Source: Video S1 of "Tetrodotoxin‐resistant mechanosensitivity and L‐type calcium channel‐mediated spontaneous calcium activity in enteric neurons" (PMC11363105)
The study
The authors image calcium in the enteric nervous system of mouse gut at embryonic, fetal, early postnatal and adult stages, and use drugs and mechanical stimulation to ask which channels its activity depends on.

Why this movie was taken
It covers the earliest stage studied, embryonic day 11.5. The explanted ileum is filmed before and after adding tetrodotoxin (TTX, 1 µM), which blocks voltage-gated sodium channels. Embryos come from GCaMP6f fl/fl males crossed with Ht-PA::Cre females, so the calcium sensor GCaMP6f (green, brighter when calcium rises) is expressed in neural crest cells and their derivatives (neurons, glia, progenitors); in some embryos of this cross it can also appear in smooth muscle. Guts of this age were held in 1% low-melting agarose under medium at about 36.5 °C and imaged by spinning disk confocal microscopy with a 10x objective at 2 frames per second. The file opens with a title card reading "E11.5 Mouse". A clock is printed at upper right, probably min:s; whether it restarts after TTX is not known. Scale bar 100 µm.

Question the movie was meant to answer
Is there spontaneous calcium activity in these cells at E11.5, and what, if anything, does TTX do to it?

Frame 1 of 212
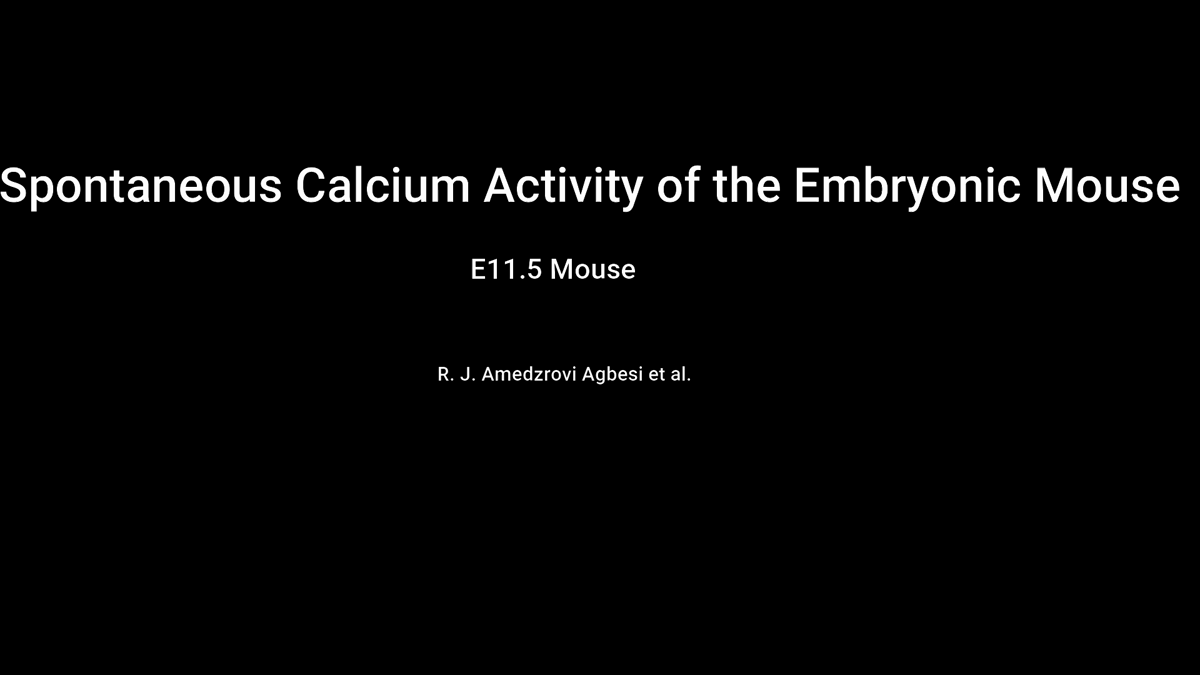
The system is the forming enteric nervous system of the E11.5 mouse ileum. From other work, vagal neural crest cells enter the foregut around E9.5 and move tailward in interconnected chains through the gut mesenchyme, reaching the ileum and caecum at about this age. Most are still dividing, migrating progenitors, but a minority have begun to express neuronal markers and extend neurites, while mature glia, ganglia and circuits come later. Smooth muscle fibres are still absent from the midgut at E11.5 and first appear at E12.5 (PMC11458798), so muscle contraction should not disturb these cells.

GCaMP6f in these crest-derived cells reports cytosolic calcium. A rise could come from voltage-gated calcium channels opened by depolarisation, from transmitter, peptide or purine receptors, or from release by internal stores. TTX separates part of this: calcium events driven by sodium-channel action potentials should fall, whereas events triggered by calcium channels, receptors or stores should persist. Crest cells already express several sodium channels at E11.5, and embryonic enteric neurons can fire action potentials (PMC4370736), so either outcome is plausible.

No tissue is visible yet, only the title card giving the age. Its words "spontaneous calcium activity" are the authors' description; the cells' resting calcium, arrangement and activity remain to be seen.

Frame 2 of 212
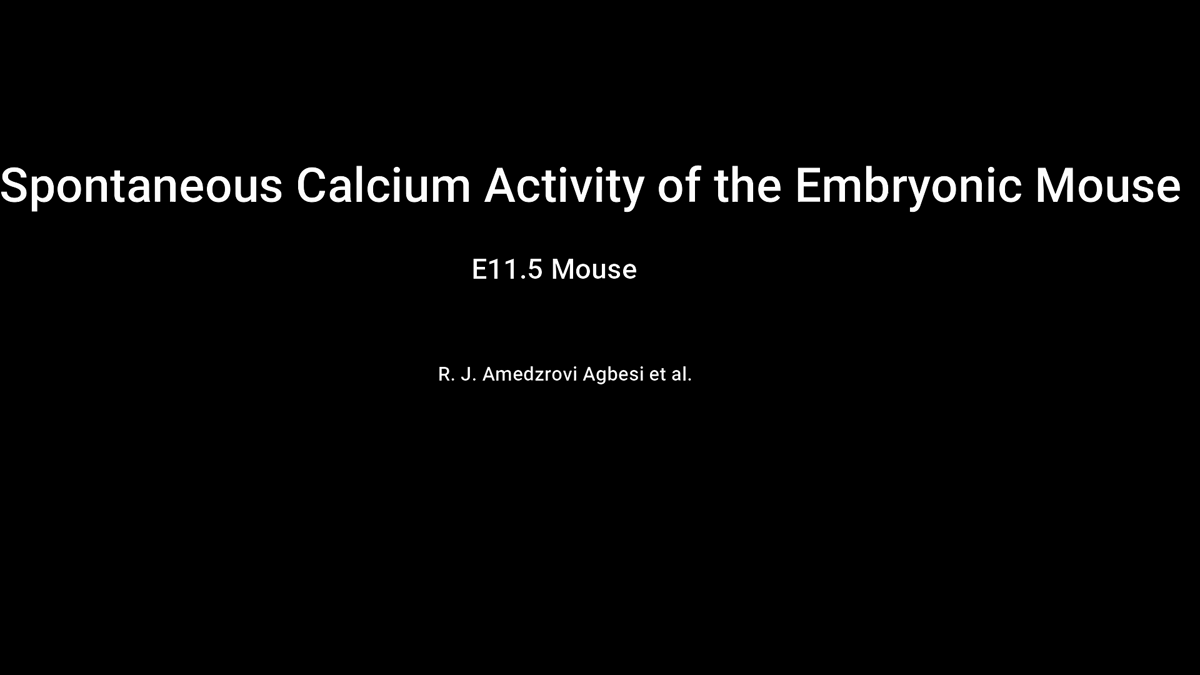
The enteric neural crest cells have not yet come into view: the title card is still showing, so this interval says nothing about their resting calcium, their activity or their sensitivity to TTX. No calcium event can be scored, and the card's frames should not be counted as a quiet period of the gut.

The first tissue frames, before TTX, will have to supply the baseline. If crest-derived cells are spontaneously active, individual cells should brighten and dim again while their neighbours stay steady, or groups should do so together if they are coupled. At 2 frames per second, single action potentials would not be resolved; GCaMP6f would report only the slower calcium rise that a spike, a burst or store release leaves behind. Kinetics alone will therefore probably not identify the source, which makes the comparison with TTX the more informative test.

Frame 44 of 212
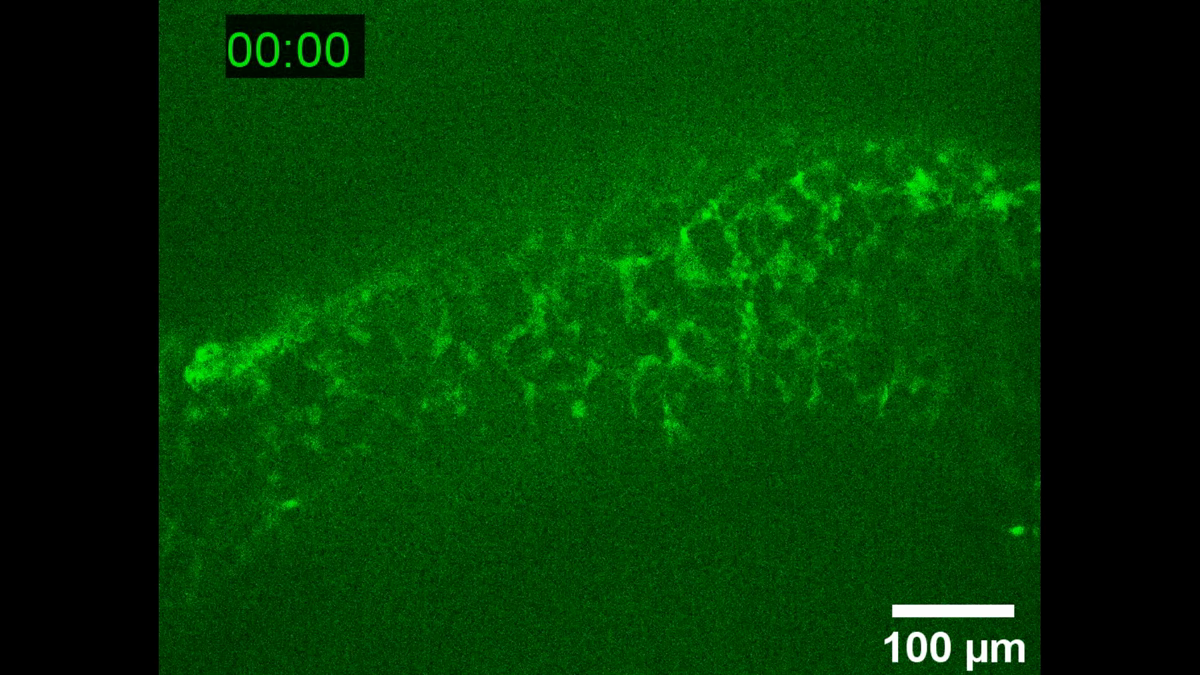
The crest-derived cells have already colonised this stretch of ileum and joined into a loose network: GCaMP6f-positive cells form short, branching strands around unlabelled gaps a few tens of micrometres wide, probably filled by mesenchyme. This fits the interconnected chains known from other work, in which contact between cells helps them advance and spread evenly. No compact ganglia are evident, and no continuous sheet of aligned labelled cells suggests sensor expression in smooth muscle.

The cells are visible at rest, but their brightness is uneven. The brightest groups, including those along the gut's edge, could have higher calcium, but could equally contain more sensor, or more cells overlapping where the curved wall is seen edge-on. A single frame cannot show which cells are active. The clock reads 00:00 and no drug label appears, so this is probably the start of the pre-TTX baseline; activity will show as cells brightening and dimming relative to this pattern.

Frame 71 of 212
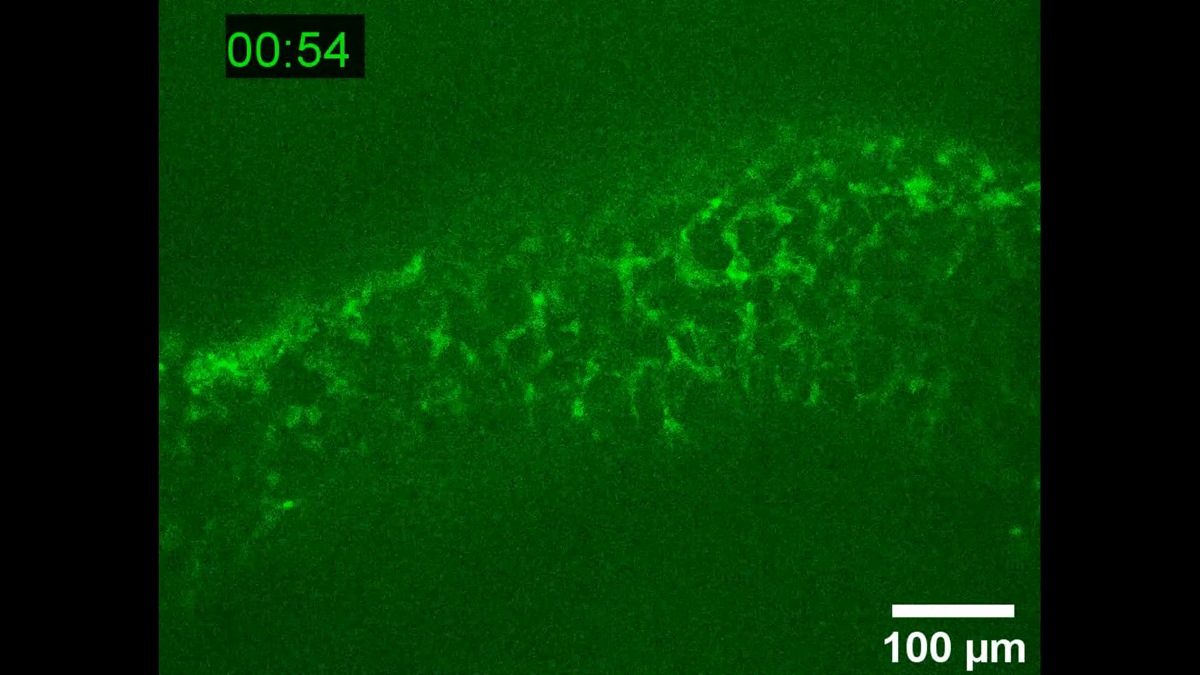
Some crest-derived cells at E11.5 are spontaneously active: single cells and small clusters raise calcium at different times while most of the network holds steady. Along the gut's edge, the rounded end cluster that was bright at 00:00 has dimmed by 00:10, so part of its brightness was raised calcium rather than just extra sensor or overlap. Other cells brighten farther along the edge at 00:10 and 00:18, then a cluster between them around 00:26-00:36, and an elongated strand at 00:54. A cell deeper in the network also lights at 00:10 and fades.

The sites follow no steady order, which argues against one travelling wave or a tightly coupled network. Each cell or cluster is probably triggered locally, by intrinsic excitability, purines or store release. The network keeps its shape, so contraction is an unlikely cause.

The clock advances about 2 s per movie frame, so the time resolution here is coarser than my earlier 2 frames per second. No drug label appears, so this is probably the pre-TTX baseline.

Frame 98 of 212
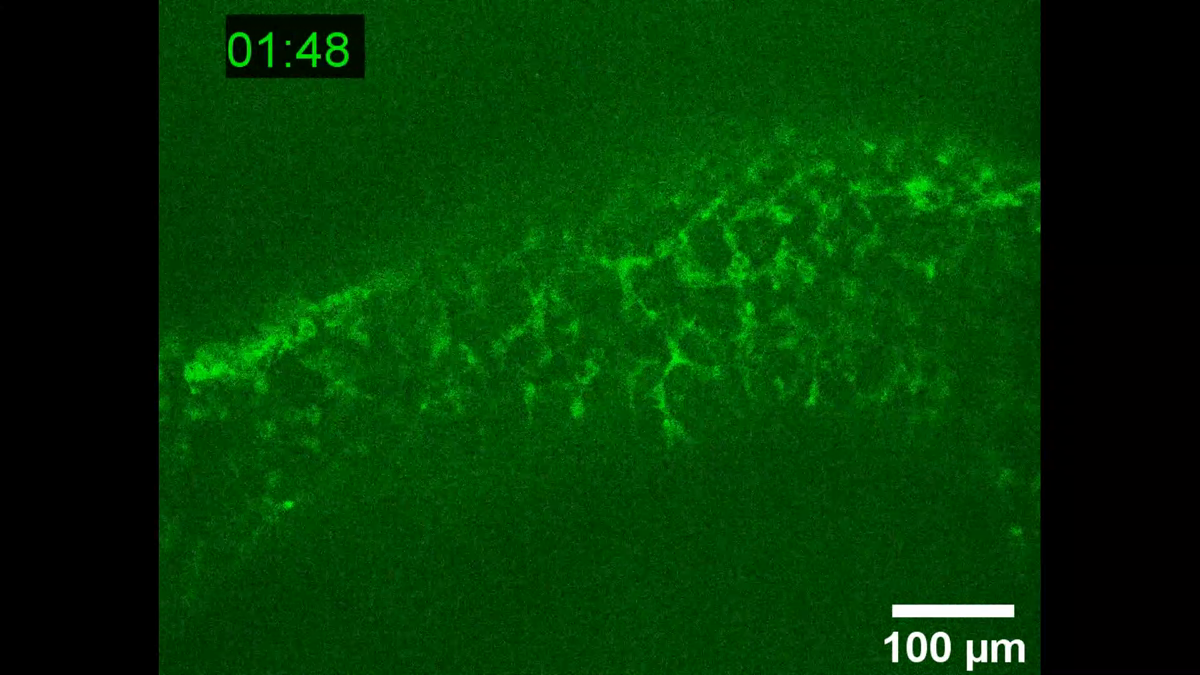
Crest-derived cells keep raising calcium mostly one by one, but here a small group joins in a local wave. Deep in the network two cells about 30 µm apart light together at 01:00, with a third about 45 µm off at 00:58. Over the next 8 s the rise spreads into the surrounding cells and thin processes, until about 60 by 80 µm has been involved by 01:08; the cells dim in turn by about 01:20, those reached last staying raised longest. Spread at a few µm per second from cell to cell suggests local signalling, such as released ATP or contact, rather than chance. In other work such waves in these cells are purine-linked but 100-1000 times rarer than single-cell events (PMC12876838).

Other single sites follow: a cluster near the network's lower margin and the rounded end cluster on the gut's edge around 01:22, then edge groups at about 01:32-01:38.

At 01:42 one cell on the branched strand brightens, peaks at 01:44 and is already falling by 01:48. Its rise fills a body and a short process over about 45 µm; the rest of the strand stays at its resting signal. That shape suits either an early neuron or a migrating progenitor.

The network holds its shape, and no TTX label appears, so this is probably still baseline.

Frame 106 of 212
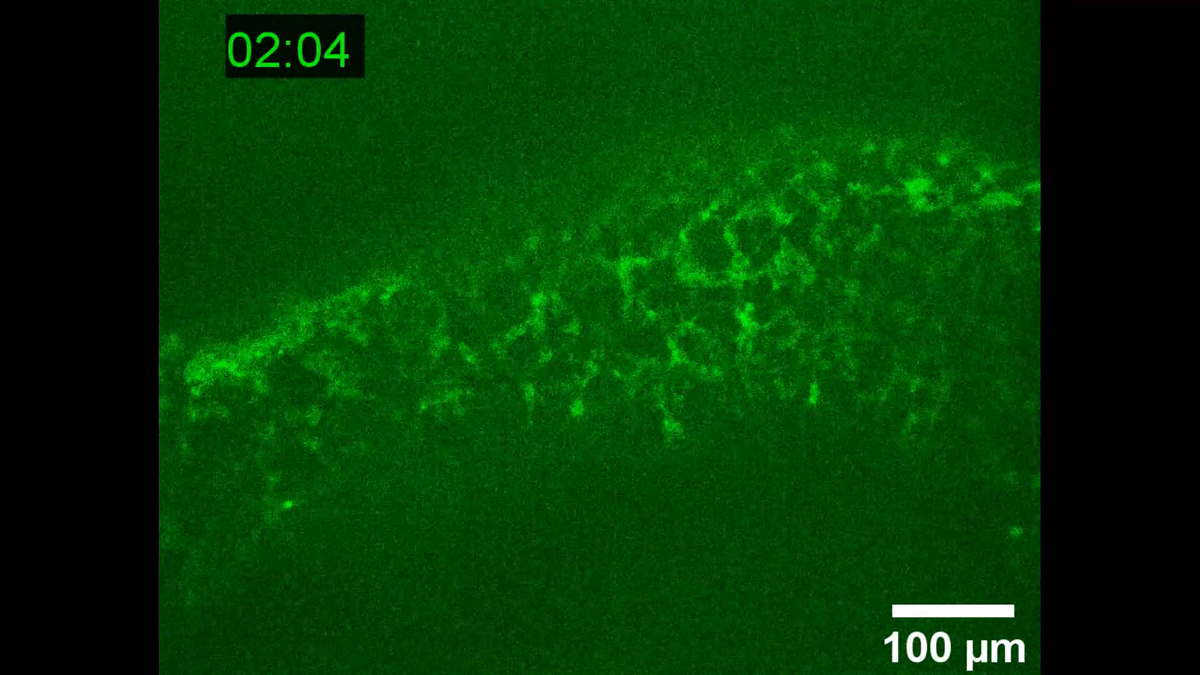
The crest-derived cells are still firing calcium events one after another at separate sites. In the cell on the branched strand, calcium has lost more than half of its rise by 01:48, then lingers at about a third of the peak until nearly 02:00 before reaching rest. GCaMP6f itself follows calcium faster than this, so the long tail probably reflects prolonged entry or release, or slow clearance, rather than one brief spike.

As that cell settles, the elongated cell that helped start the wave at 01:00 fires again at 01:58. Its lower part brightens first and dims while the rise moves into its upper part by 02:02-02:04, so calcium can travel along a strand over several seconds. A small cell at the network's lower margin rises at 02:02-02:04. No relay of cells lights up between the branched strand and these sites, so independent triggering remains likelier than a wave joining them.

Along the gut's edge, the rounded end cluster dims again while one small group fires at 01:52 and another at 01:56-02:00, roughly 75 µm away. The same edge sites have fired more than once in two minutes, so each cell seems to recover and repeat on its own schedule. No TTX label appears.

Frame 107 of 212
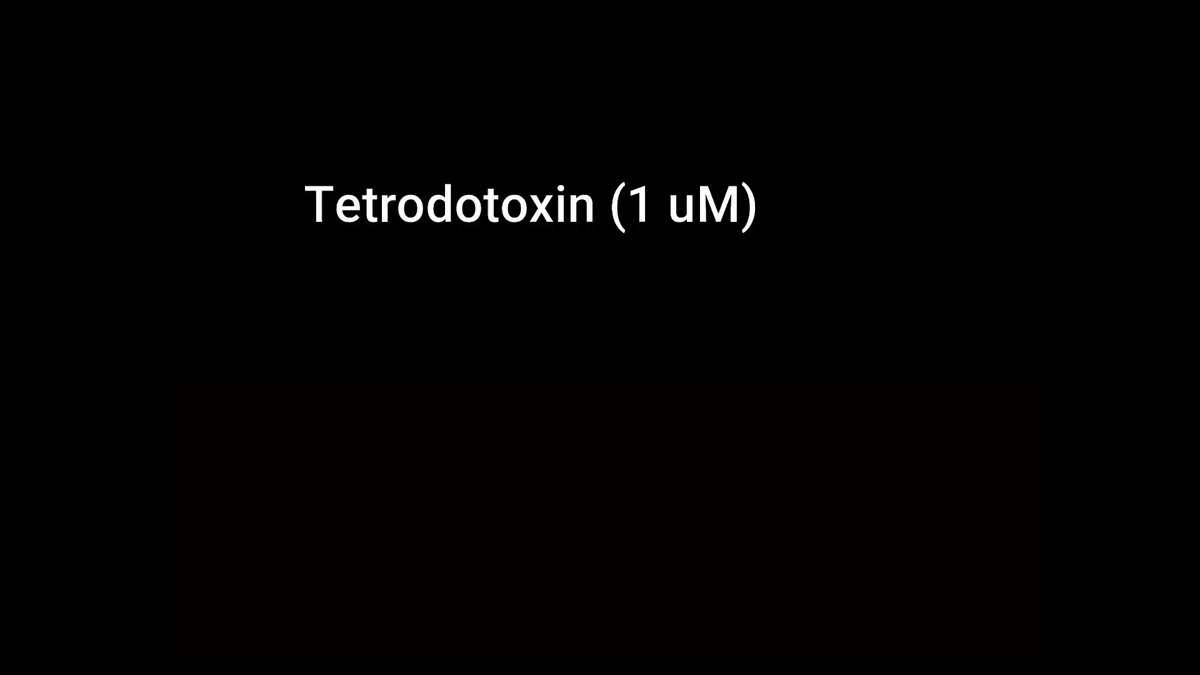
The crest-derived cells are out of view: a card now announces tetrodotoxin at 1 µM, so no calcium response can be scored yet. It does settle that the activity from 00:00 to 02:04 was very probably the pre-drug baseline: mostly scattered, asynchronous events lasting several seconds in single cells and small clusters, plus one local wave deep in the network.

TTX plugs the outer pore of voltage-gated sodium channels, and 1 µM should silence the sensitive types. Of the types found in E11.5 crest cells (Nav1.3, 1.5, 1.6, 1.7 and 1.9; PMC4370736), Nav1.9 resists this dose and Nav1.5 may be only partly blocked, so persistent events would exclude TTX-sensitive spikes but not every sodium current. Persistence would favour calcium channels, surface receptors or store release, while clear loss would point to sodium spikes in early neurons. A mixed result, with some sites falling silent, is also possible. The card does not say how long the gut was exposed, so rundown or a focus shift could also change activity.

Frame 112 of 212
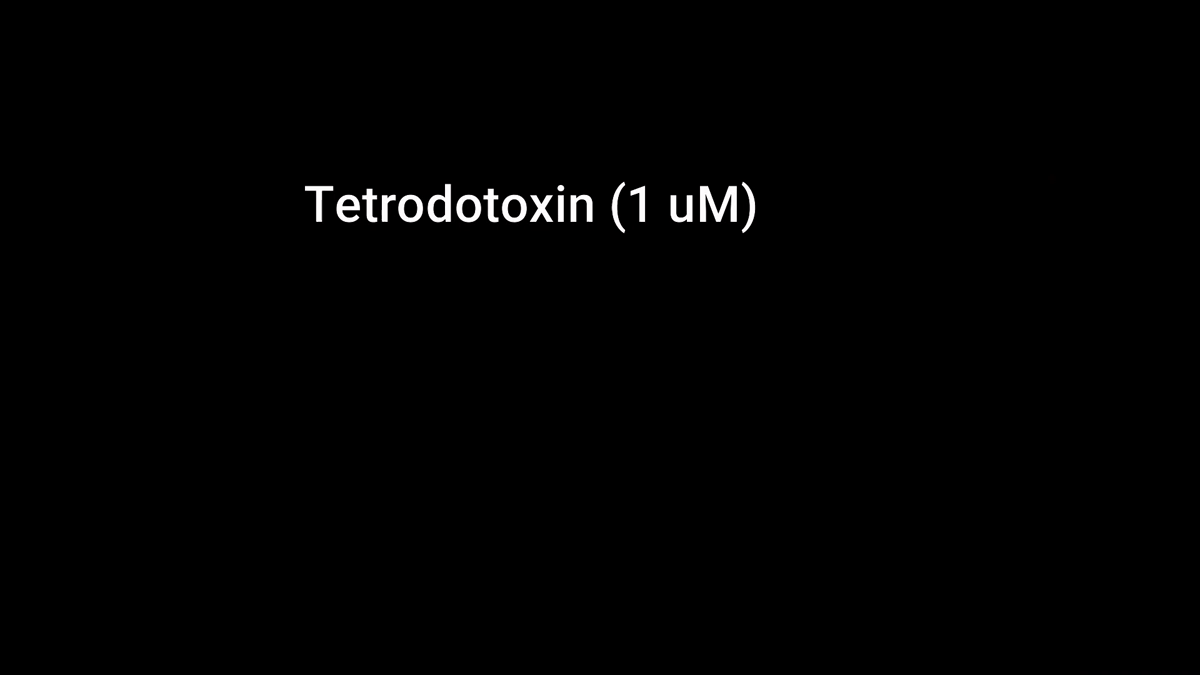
The crest-derived cells remain out of view behind the TTX card, so this interval shows neither silence nor persistence of their calcium events, and its dark frames should not be read as block.

When the tissue returns, the most useful comparison will be site by site: whether the same chains are recognisable, and whether cells that were active at baseline, such as the rounded cluster at the gut's edge and the branched strand, still raise calcium. Because each site fired only once or a few times in about two minutes, silence at any one of them would be weak evidence; the number of active sites across the network matters more. Event shape could also be informative: if sodium spikes carry excitation along processes, TTX might leave local rises in cell bodies while removing those that fill a whole strand.

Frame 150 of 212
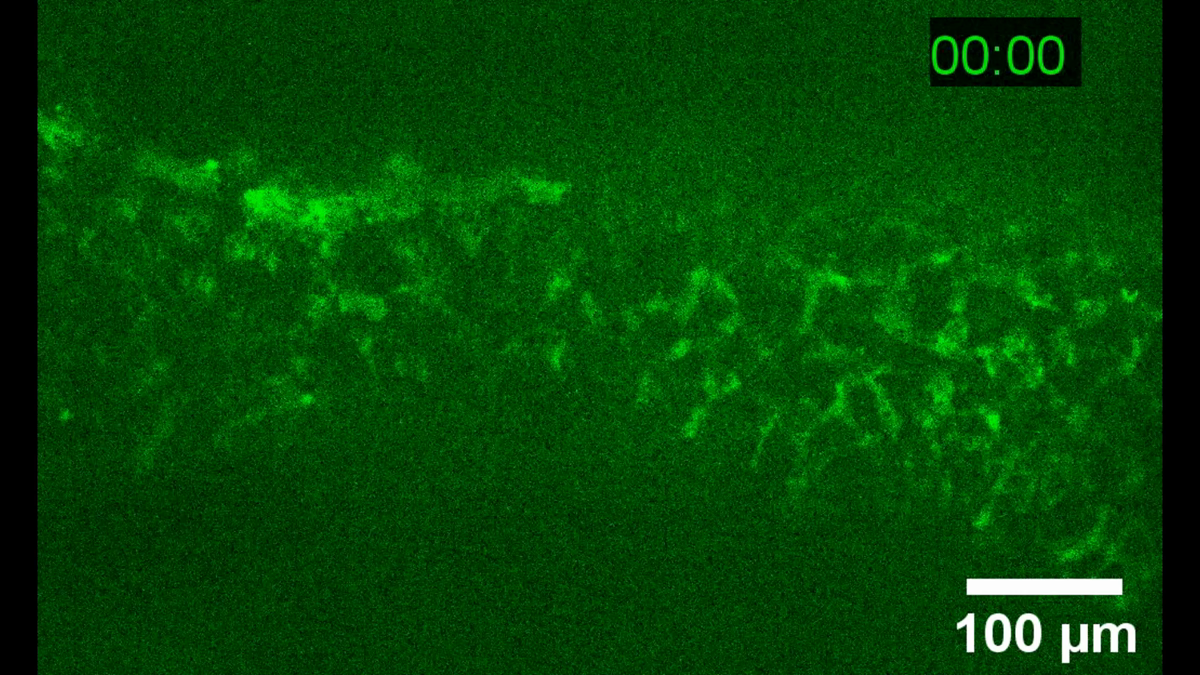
The crest-derived cells are back in view, this time in TTX, and they are the same cells as before: the gut has been turned by about 22° and is shown enlarged, but the bright edge group with its rounded end cluster, the dark gaps and most strands match the baseline. The field now also takes in more of the gut beyond that end cluster. Because individual sites can be recognised, activity can be compared cell by cell across the drug. Some deep strands look different in sharpness, probably from a small change of focal plane.

Thin processes remain visible and resting GCaMP6f signal is broadly similar, so the drug has caused no obvious cell damage, process retraction or general calcium overload. That is expected if most of these cells are progenitors whose resting calcium owes little to sodium channels.

A few sites stand out, including a compact cell deep in the network and the end cluster on the edge, which was also active at baseline. Either could be mid-event or simply hold more sensor, so one frame cannot show whether activity persists. The test is whether such cells dim and others brighten over the next two minutes.

The clock has restarted at 00:00, so the time since TTX was added is unknown.

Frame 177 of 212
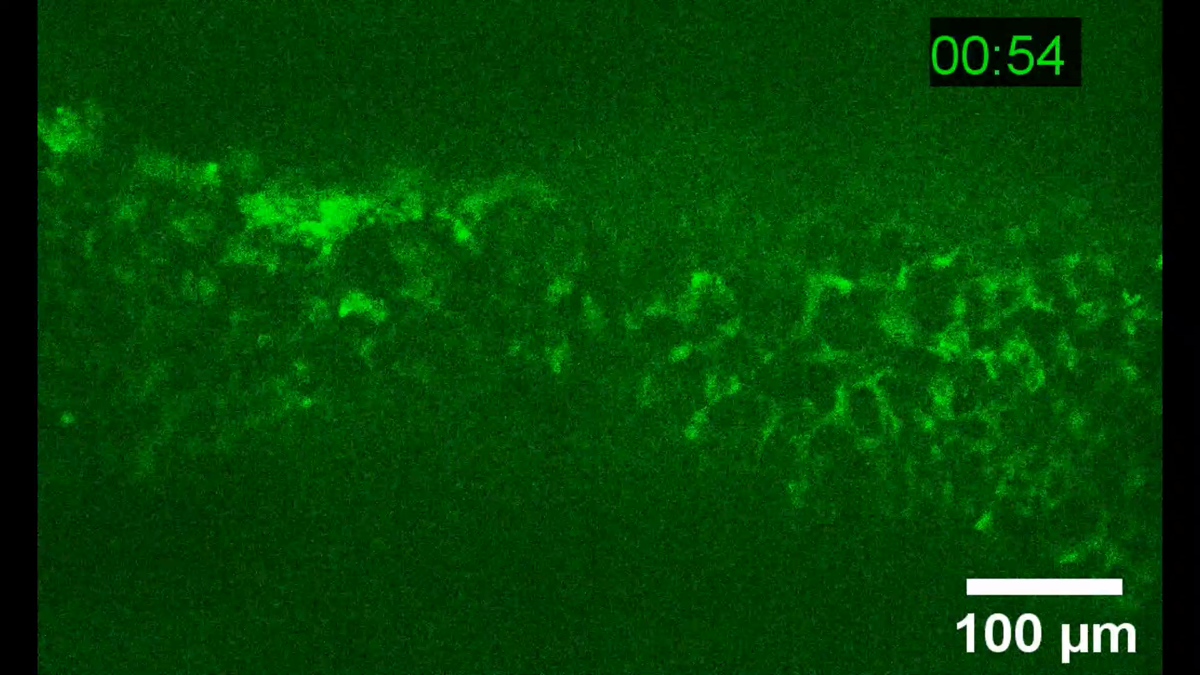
The same crest-derived cells keep raising calcium in TTX, still at scattered sites and different times, so at least part of this activity does not need TTX-sensitive sodium channels. The end cluster that stood out at 00:00 peaks by 00:04 and fades, so it was mid-event, just as it had fired before the drug. A slender cell in the network, about 40 µm long, brightens by 00:10 and fades by 00:26. Another site nearby lights at 00:18-00:26, a lower-margin cluster that had fired twice at baseline at about 00:30, then an elongated cell at 00:36. Along the edge, small groups take turns, including sites that were active before TTX; the large edge group rises around 00:40-00:50, and a deeper cell that had stayed steady brightens at 00:54.

Repeated firing by the same sites across the drug is stronger evidence than a similar overall look: these cells have not handed over to a different, TTX-resistant population. Calcium still fills elongated cells, which weakens my suggestion that TTX might remove strand-filling events. Calcium channels, surface receptors or store release could sustain this, and TTX-resistant sodium channels are not excluded. Poor drug access is unlikely, since intact E11.5 guts admit antibodies and far larger toxins (PMC4370736), but a modest reduction in event number cannot be ruled out.

